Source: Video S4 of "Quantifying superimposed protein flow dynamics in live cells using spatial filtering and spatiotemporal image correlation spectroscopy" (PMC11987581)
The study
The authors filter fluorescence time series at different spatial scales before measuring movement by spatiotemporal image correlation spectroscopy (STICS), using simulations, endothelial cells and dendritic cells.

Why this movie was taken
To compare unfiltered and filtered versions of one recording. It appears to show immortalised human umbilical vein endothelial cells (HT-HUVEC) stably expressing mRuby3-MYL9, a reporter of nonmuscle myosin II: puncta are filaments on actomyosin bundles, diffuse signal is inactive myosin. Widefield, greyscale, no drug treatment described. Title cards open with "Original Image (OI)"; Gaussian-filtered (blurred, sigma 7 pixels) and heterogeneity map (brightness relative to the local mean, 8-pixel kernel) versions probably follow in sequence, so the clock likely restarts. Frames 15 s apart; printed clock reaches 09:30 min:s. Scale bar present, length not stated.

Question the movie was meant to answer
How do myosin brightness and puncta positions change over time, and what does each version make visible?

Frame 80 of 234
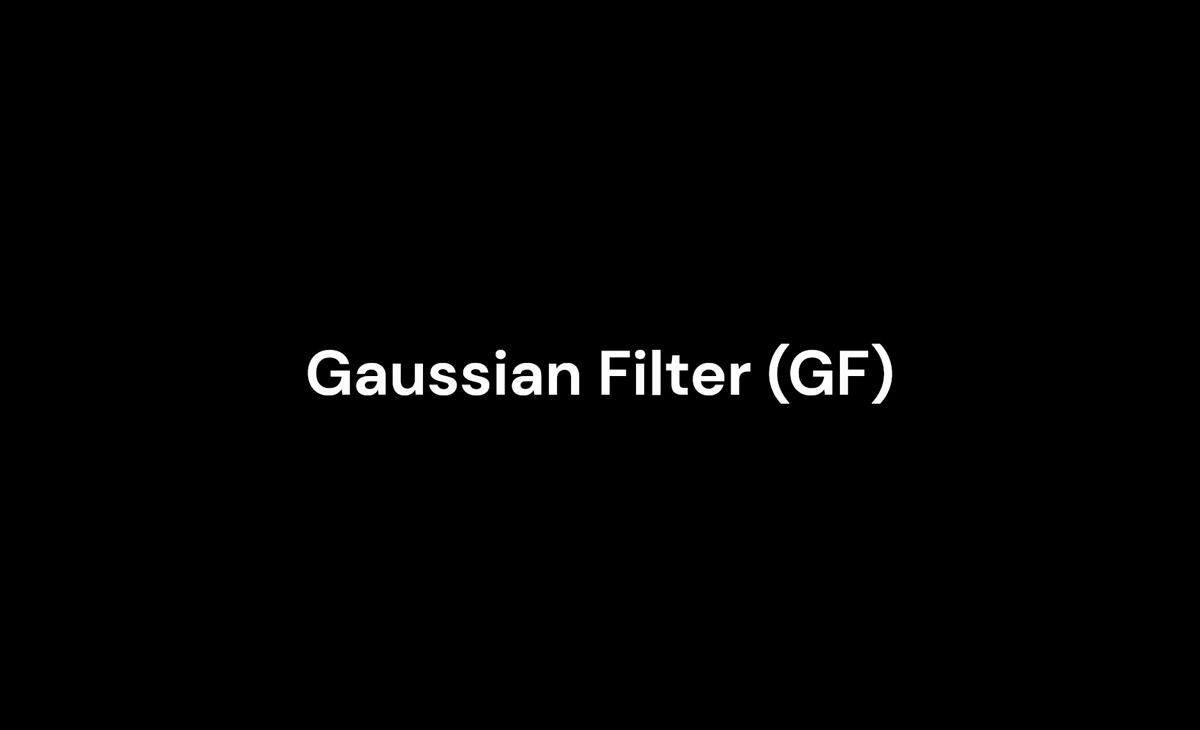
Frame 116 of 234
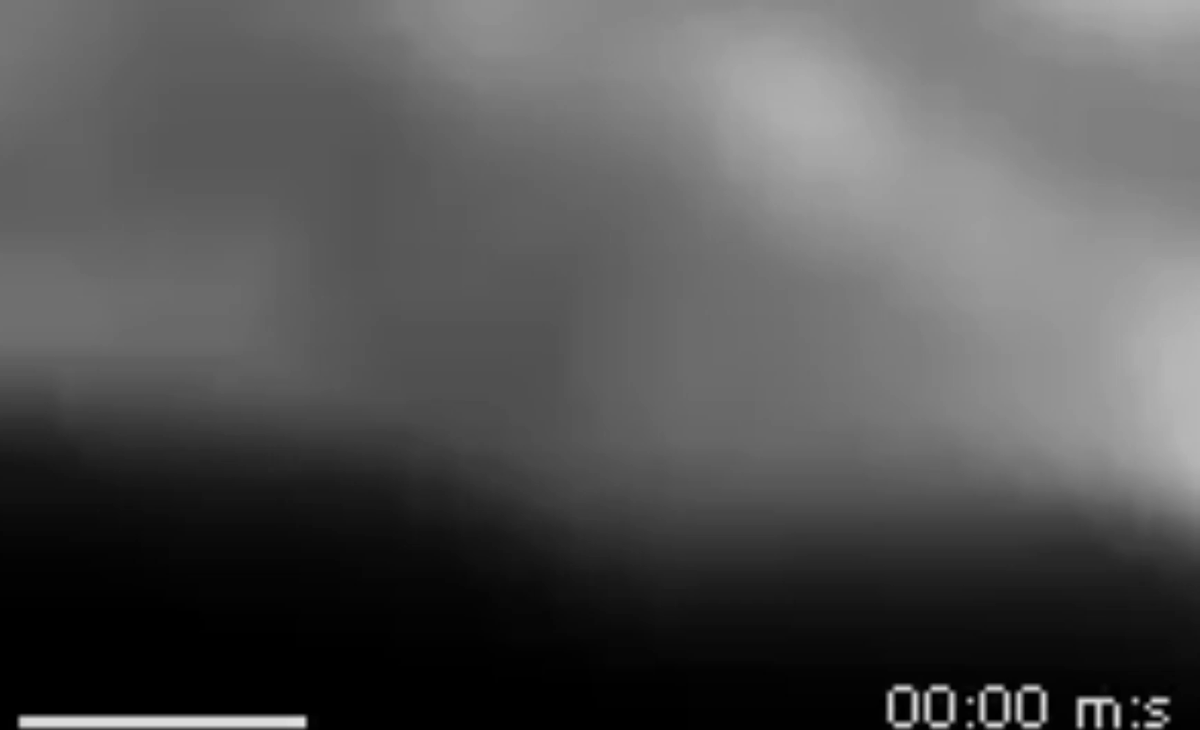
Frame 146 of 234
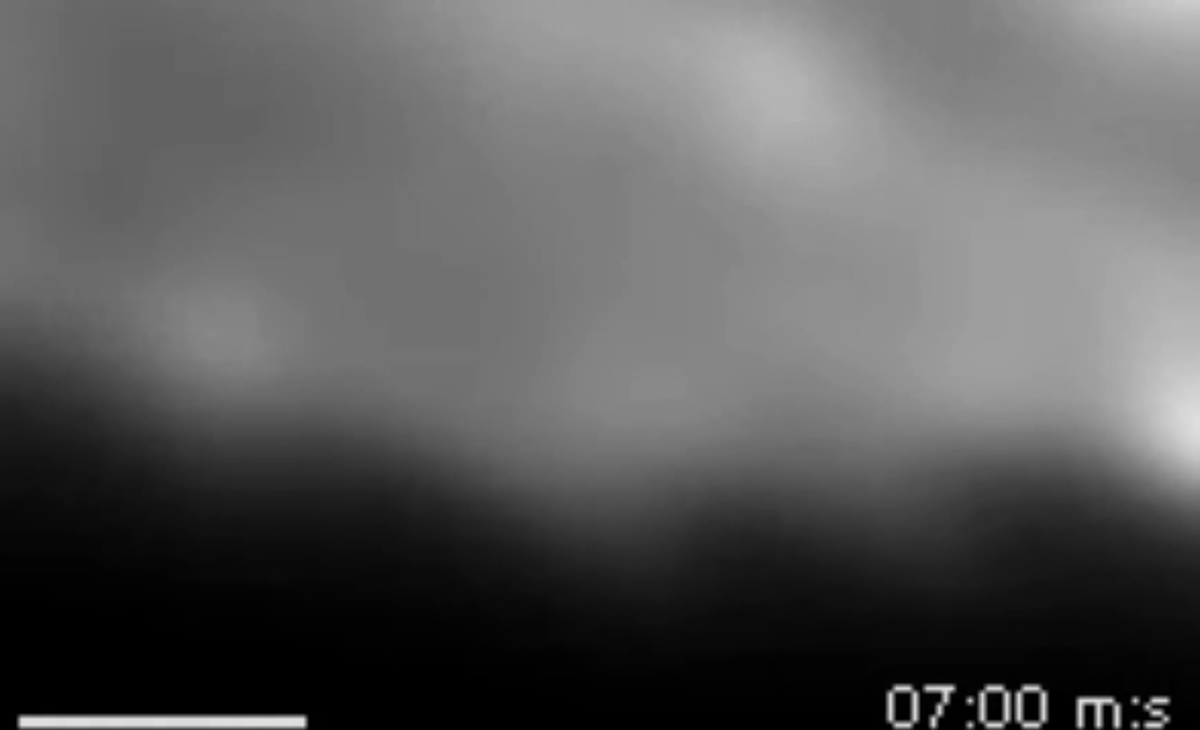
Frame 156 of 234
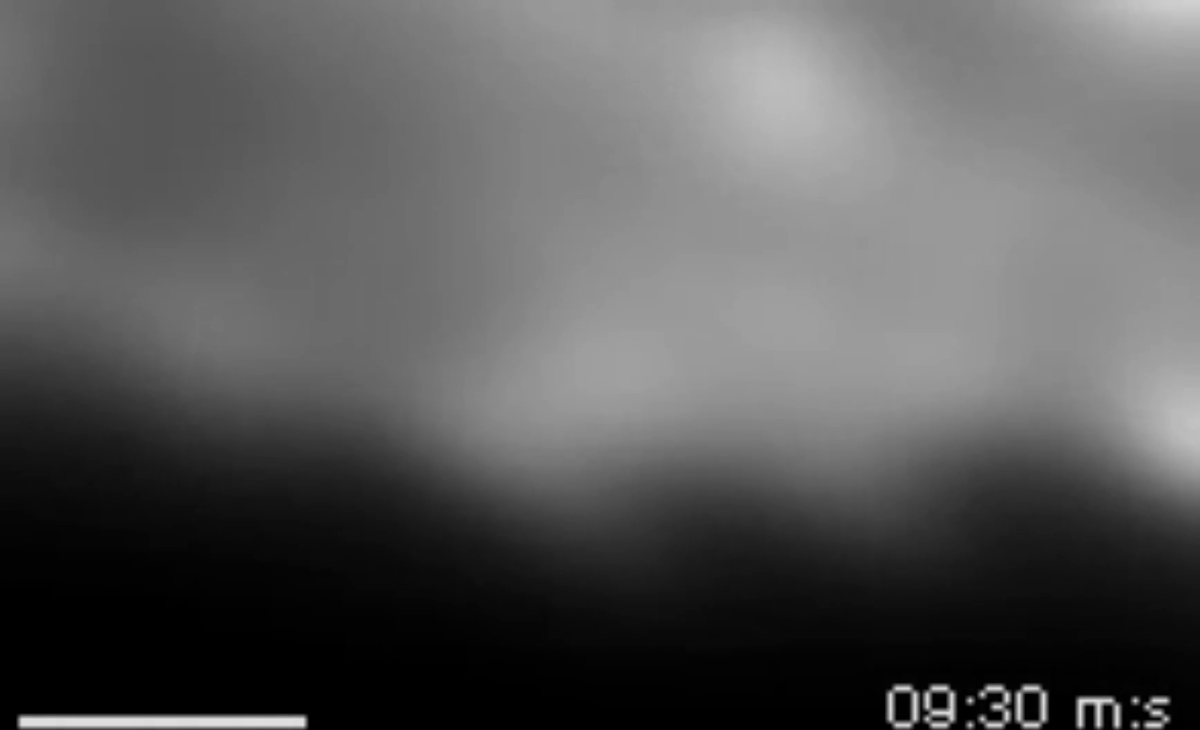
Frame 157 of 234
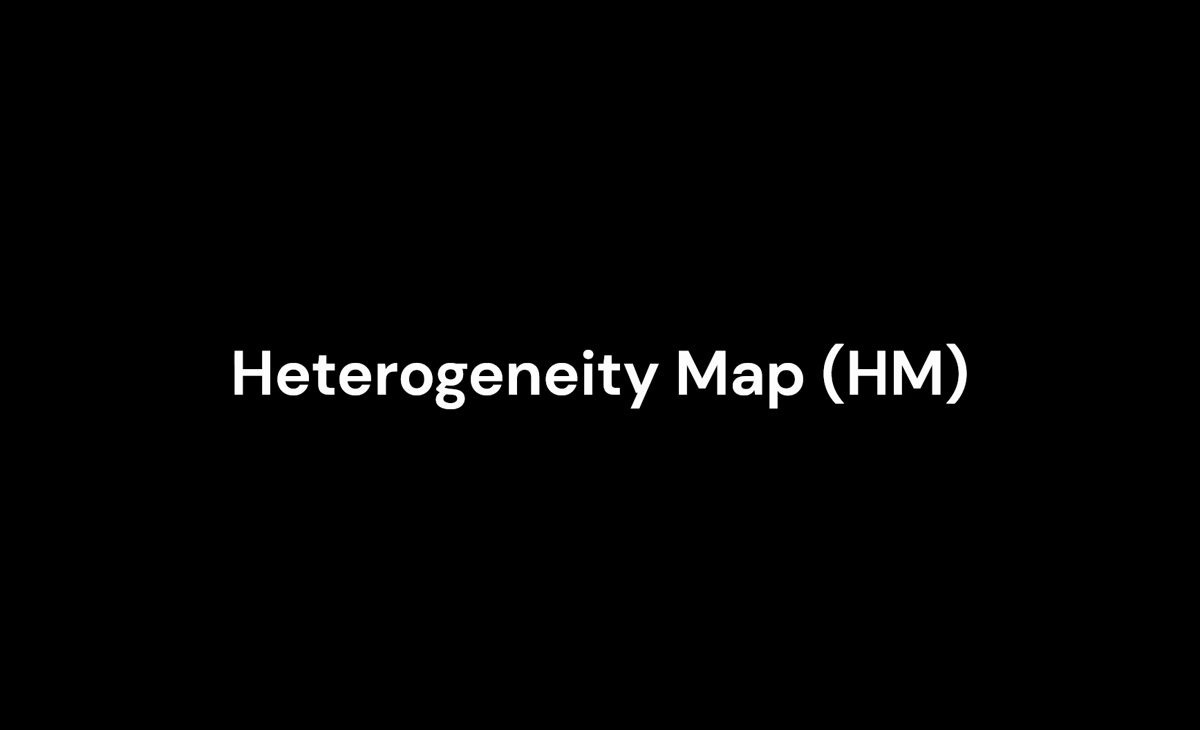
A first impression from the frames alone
A regional MYL9 pulse travels along the cell while myosin puncta move mostly a different or opposite way. Frames show the far-end signal rising from about 01:30, peaking at the field's margin near 04:00, with the crest then shifting toward the spikes and weakening. My notes put it about ten times faster than the puncta pattern, which flows inward. Filaments are therefore not simply being carried along. Rho/myosin pulses and waves are known in other cells. Inference: a recruitment or activation wave in a resting endothelial cell with no drug described, or a travelling bulge of thicker cytoplasm. The origin may lie outside the view, and this is a single event.

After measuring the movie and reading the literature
Myosin glow outruns myosin filaments in endothelial cell
In one event in one blood-vessel cell, a broad band of myosin brightness spread along the cell edge at about 4-7 micrometres per minute while the myosin filaments beneath it crept more than ten times slower, mostly inward, which is the effect the source paper shows this recording to demonstrate.

First, what cannot be claimed. This is 1 event in 1 cell, with no independent myosin cell to compare (0 of 0). No volume marker, Rho sensor or inhibitor is present, so the activation-wave mechanism is untested.

What is seen: a broad brightening begins at the left margin at about 1:30-2:00, peaks in region A at 4:15, in neighbouring B at 5:15, and tissue nearer the spikes is still rising at 9:30. The crest covers the first 7-11 um at 3.9-6.9 um/min. Myosin puncta beneath it move at about 0.1-0.35 um/min. The same method recovers injected motion up to 5.2 um/min, so carried puncta would have been detected. A distant stress-fibre region stays within 6 %, and the event is in the unfiltered frames and in the whole-cell movie of the same cell.

Two parts of the first reader's account are narrower than stated. Puncta flow mostly inward; it is clearly opposite to the wave only in B after the pulse and in C. And the crest jumps to a separate build-up near the spikes rather than crossing the whole field.

It is not new. The paper chose the region for this, cites Video S4 for it and plots it in Fig 4B-O. Fig 2 shows only stills. The nearest other paper opened, PMC11378911, reports pulses and propagating waves of Rho activity with edge retraction in the same cell line, with myosin following minutes later. That makes an excitable Rho/myosin event the likeliest setting, by inference.

One point goes past the passages I read. Recruitment onto filaments should raise puncta contrast in proportion to brightness. It does in C overall (slope 1.35, 95 % 0.79-1.79), though only 0.5 in C's first half. In A it barely does: 0.18 (-0.15 to 0.57), 0.12 in the whole-cell movie. But the upper-left part gives 0.75, B gives 0.63, rise and fall in A alone give about 0.3, and a local blur of 0.8-1.0 native pixel would hide a true punctate gain. The edge near x=40 also bulges about 1.5 um after the crest arrives. Thicker cytoplasm, a ruffle, soluble MYL9, dense unresolved filaments and slight blur all remain open, so the reader's own rival is not refuted.

A volume marker with MYL9 and a Rho sensor, in TIRF or z-stacks over a wider field, would decide. Low score: this is what the source movie was made to show.

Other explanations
1. Travelling bulge of thicker cytoplasm, dorsal ruffle or soluble MYL9 as the main cause of the far-end phase: about 35 %. For: weak contrast gain in A and M, local protrusion. Against: does not explain C's late contrast gain. Untestable here. 2. True punctate brightening hidden by slight local blur: possible, not excluded. A x1.47 brightening blurred by 0.8-1.0 native px gives a contrast ratio of 1.15-1.03, like the 1.16-1.20 measured in A. 3. Puncta carried along: rejected. 4. Global focus drift, lamp or bleaching: unlikely (<5 %); control mean varies 6 %, its contrast does not fall, and regions peak at different times. 5. Filter artefact: rejected. 6. Separate local rises rather than one wave for the spike-side part: about 40 % (crest jump).

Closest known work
Nearest: PMC11987581 (source, opened): same recording, same claim; nothing of the assigned finding is left as new. PMC11378911 (opened in passages; shares authors R. Migueles-Ramirez and A. Hayer): same HT-HUVEC and mRuby3-MLC; pulsatile activity and propagating waves of Rho activity and edge retraction (Fig 3J), NM2 rises minutes after Rho; differs in using a Rho sensor and edge windows and, in passages read, not comparing wave with puncta speed. PMC7710677 (opened in passages): Rho activity pulses and propagating waves with myosin as slow inhibitor; differs in cell and in tuned GEF-H1. PMC7380942 (abstract only): propagating RhoGTPase waves in migrating cells. PMC10202956 (abstract only): wave-like podosome dynamics. Left as possibly new: only the smooth-versus-punctate distinction, unproven.

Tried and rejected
Matching S4 to the whole-cell movie with the drawn yellow box failed (correlation about 0.6); matching at calibrated scale worked (0.99). Loading all whole-cell frames ran out of memory. Spatial-maximum crest tracking was jumpy, replaced by per-position timing. Whole-cell kymographs showed slower rises in A (about 27 min) and B (about 34 min) and an edge focus, no clean repeat wave. 'Puncta contrast flat in A' was softened: slope 0.05, 0.18-0.2, 0.30-0.33 for rise or fall alone, 0.75 in upper-left A2. 'Opposite flow everywhere' rejected. Eight searches in one collection found no smooth-versus-punctate report; this is not proof of absence.

